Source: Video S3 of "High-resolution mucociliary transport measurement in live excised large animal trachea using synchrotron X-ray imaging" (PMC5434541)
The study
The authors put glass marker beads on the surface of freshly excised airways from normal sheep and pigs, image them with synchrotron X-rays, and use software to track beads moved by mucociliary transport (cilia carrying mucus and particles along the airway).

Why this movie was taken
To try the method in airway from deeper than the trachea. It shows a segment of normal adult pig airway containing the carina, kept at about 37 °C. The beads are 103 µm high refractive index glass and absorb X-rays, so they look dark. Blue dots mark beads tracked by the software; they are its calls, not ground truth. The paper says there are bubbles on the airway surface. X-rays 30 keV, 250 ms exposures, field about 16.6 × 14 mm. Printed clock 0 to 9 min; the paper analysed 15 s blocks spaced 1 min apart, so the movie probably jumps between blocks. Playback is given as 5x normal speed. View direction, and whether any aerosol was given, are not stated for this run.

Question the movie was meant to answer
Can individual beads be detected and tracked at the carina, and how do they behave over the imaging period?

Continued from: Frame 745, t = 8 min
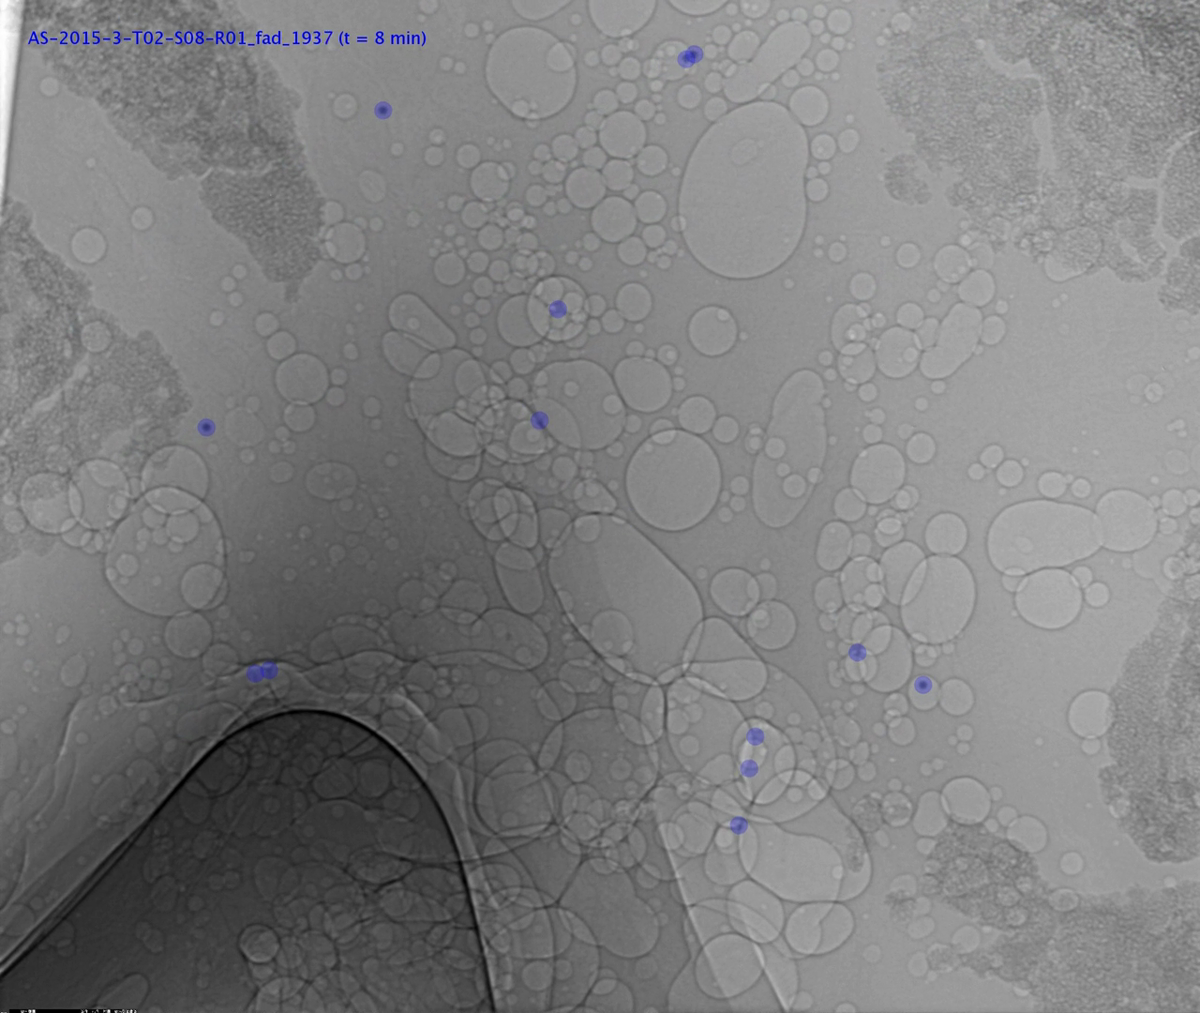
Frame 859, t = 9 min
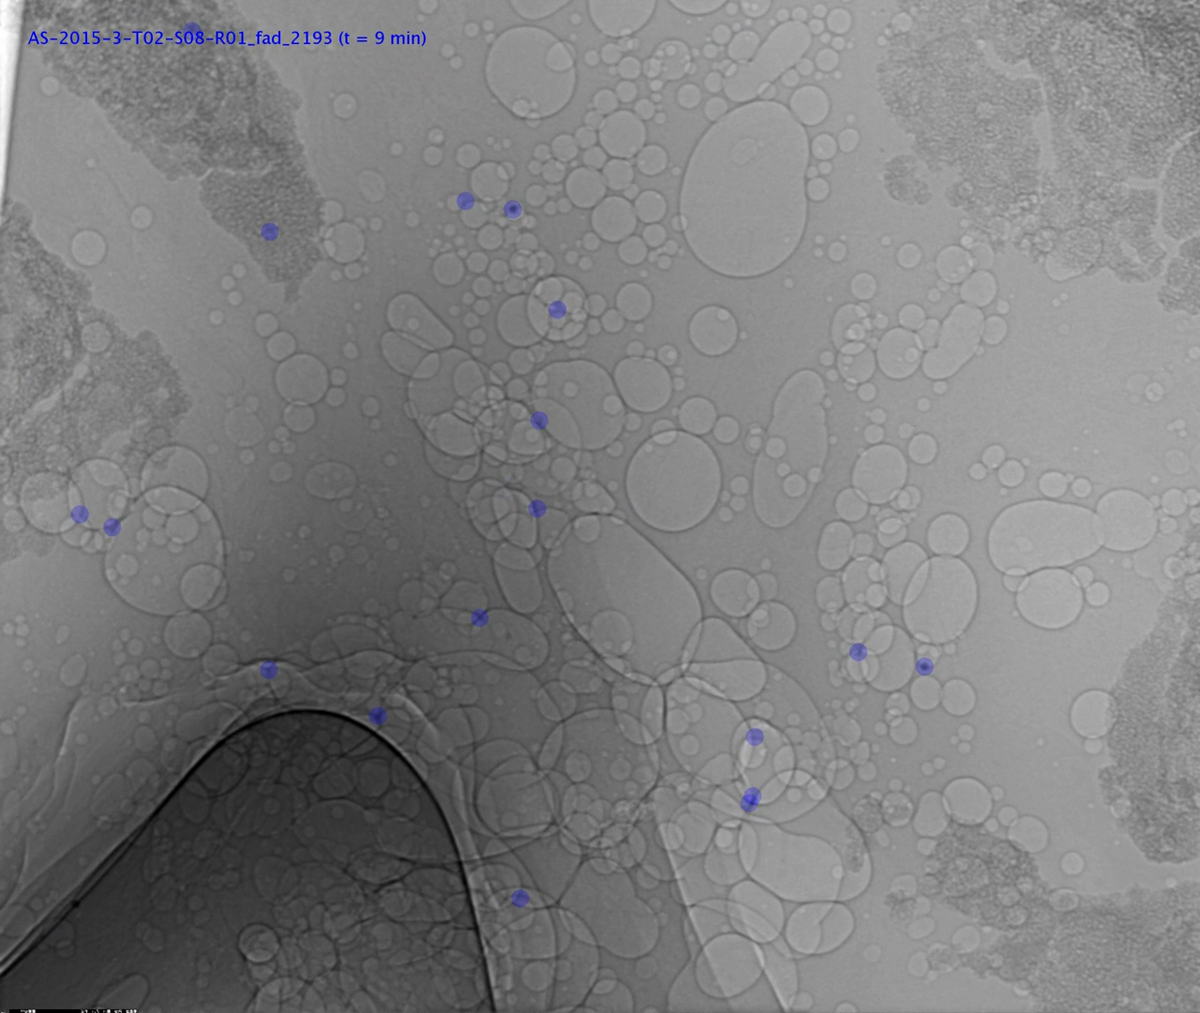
The mucociliary layer is still speeding up at the end of the imaging period, although few beads remain to report it. In the rest of the 8 min block, the outermost bead makes about 5 mm/min and the outer pair about 6, its two beads still together. All three are gone after the unseen 45 s, as expected at those speeds.

The bead that left the ridge margin first climbs at about 3.8 mm/min. If matched correctly, it covers about 3.7 mm across the gap, then makes 6 to 7 mm/min on a flatter path, where a bead made about 5 three minutes earlier. This supports a curved route rejoining the main stream, with stronger ciliary drive, thinner mucus or liquid flow there.

A new bead has arrived low on the same flank the crowd used, close along the ridge edge. It climbs at about 3 mm/min and loses its mark while still moving, so that flank is still clearing and a trickle of supply remains. It outpaces the beads low on this flank at the start, which made about 0.8. The "fixed" bead slipped about 0.25 mm during the gap, suggesting its hold is loosening. Most new stationary marks lack clear beads and are probably false, so the higher mark count does not itself show renewed supply.

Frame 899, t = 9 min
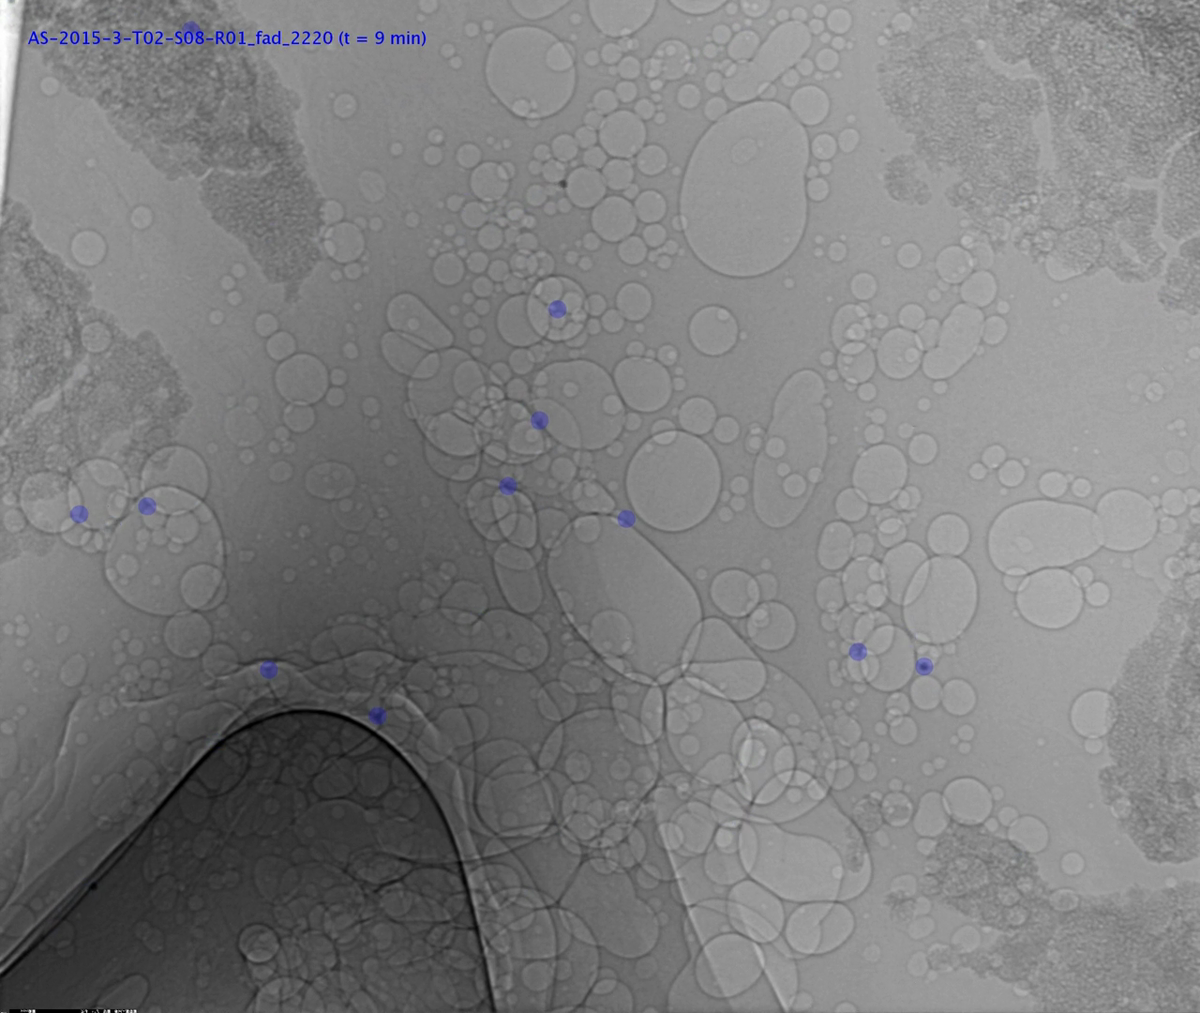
The mucociliary layer holds a steady pace through this last stretch of about 7 s, so clearance is still active at the end of imaging but shows no further speeding up here. The lone bead in the main stream continues its flat path for about 0.75 mm (roughly 7 mm/min), while the bead climbing the flank along the ridge edge covers about 0.35 mm (3 mm/min). Both advance evenly, as expected from many cilia driving mucus together. The twofold difference probably reflects local drive, mucus thickness or liquid flow; the ridge edge has been a slow place before.

The stuck bead opposite does not slip, so its hold is loosening only intermittently, if at all. Both moving beads end unmarked but still visible, and the other marks that come and go show no clear moving bead, so the lower mark count is not clearance.

Over the run, transport rose from about 0.5 to 1 mm/min on the crowded flank to 6 or more beyond it. Much of that gain happened in place: successive beads crossing the same stretch went two to four times faster as minutes passed. Stronger ciliary beating, better-hydrated mucus or draining liquid could each cause it, and bead paths alone cannot separate them.

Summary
Ciliated cells lining large airways normally beat together beneath a mucus layer, carrying trapped particles toward the larynx. Here the excised pig carina appears to keep doing this for the full 9 min, although the cilia and mucus are not seen directly.

At 0 min most beads lie on one flank of the ridge. They climb it at about 0.5 to 1 mm/min, and their path bends across the airway beyond the apex. A smaller cluster on the opposite side leaves within the first minute. Through 2 to 5 min, clumps keep their shape while the stream stretches and shears over longer distances, as expected of locally cohesive mucus. By 6 min most beads move almost as one sheet at about 5 mm/min. By 7 min the sheet makes about 6 mm/min, and by 8 min the crowd has left view with little new supply. At 9 min two beads still move, at about 7 and 3 mm/min, one newly arrived on the original flank.

Stronger beating, better hydration or draining liquid could each contribute to the gain.

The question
The movie answers clearly that single beads can be detected at the carina, and partly whether the software tracks them reliably. Through 6 min about four in five moving dark beads carry a mark, and persistent clumps can be followed between blocks. However, moving beads sometimes lose their marks, clumped beads are hard to separate, and bubble edges attract probable false marks. The last two moving beads end unmarked, while most remaining marks at 9 min lack clear beads.

Beads move around the ridge and out of view, mostly faster with time but at different local speeds. Speed is nearly steady for most beads within each 15 s block and rises between blocks. One bead beside the bubbles stays nearly stuck, while a few others on that side sit still and then go. Unseen gaps leave some identities uncertain, and one specimen cannot show repeatability.

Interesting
1. Most of the faster transport happened in place. Midway along the crowd's path, beads crossing the same stretch made about 0.6 mm/min at 0 min and 2.4 at 4 min; farther on, about 2 at 3 min and nearly 7 at 9 min. No place was always fast: where the 2 min leader reached 7 mm/min, beads at 4 to 5 min made under 4. The pig trachea in the same study stayed near 0.6 mm/min throughout, so imaging alone need not cause a rise. In sheep trachea, transport falls within seconds in room air and recovers with warm, humid air, and can rise without faster beating (PMC7966670), so rewarming or rehydration is plausible. I am confident of the gain, unsure of its cause. Measuring beat frequency, temperature and liquid depth at fixed sites would test it.

2. Bubbles hardly join the bead stream. Over the whole run some drift roughly 0.2 to 0.3 mm, most under 0.15 mm, while the ridge moves about 0.01 mm. They may lie on another surface or outside the driven mucus. In piglet trachea, beads of this size move when caught in mucus strands and hardly move when not (PMC13345036), which could also explain beads here that stay put. I am confident of the mismatch, not its explanation; tomography could locate both.

3. Four beads at the ridge margin in turn moved away from the main stream along one route. Two left view; at 7 min another had already turned to run with the stream, and one probably rejoined it by 9 min. A local eddy or turned ciliary beating could do this. Confidence is moderate; continuous imaging, tilting the tissue and mapping cilia orientation would help.

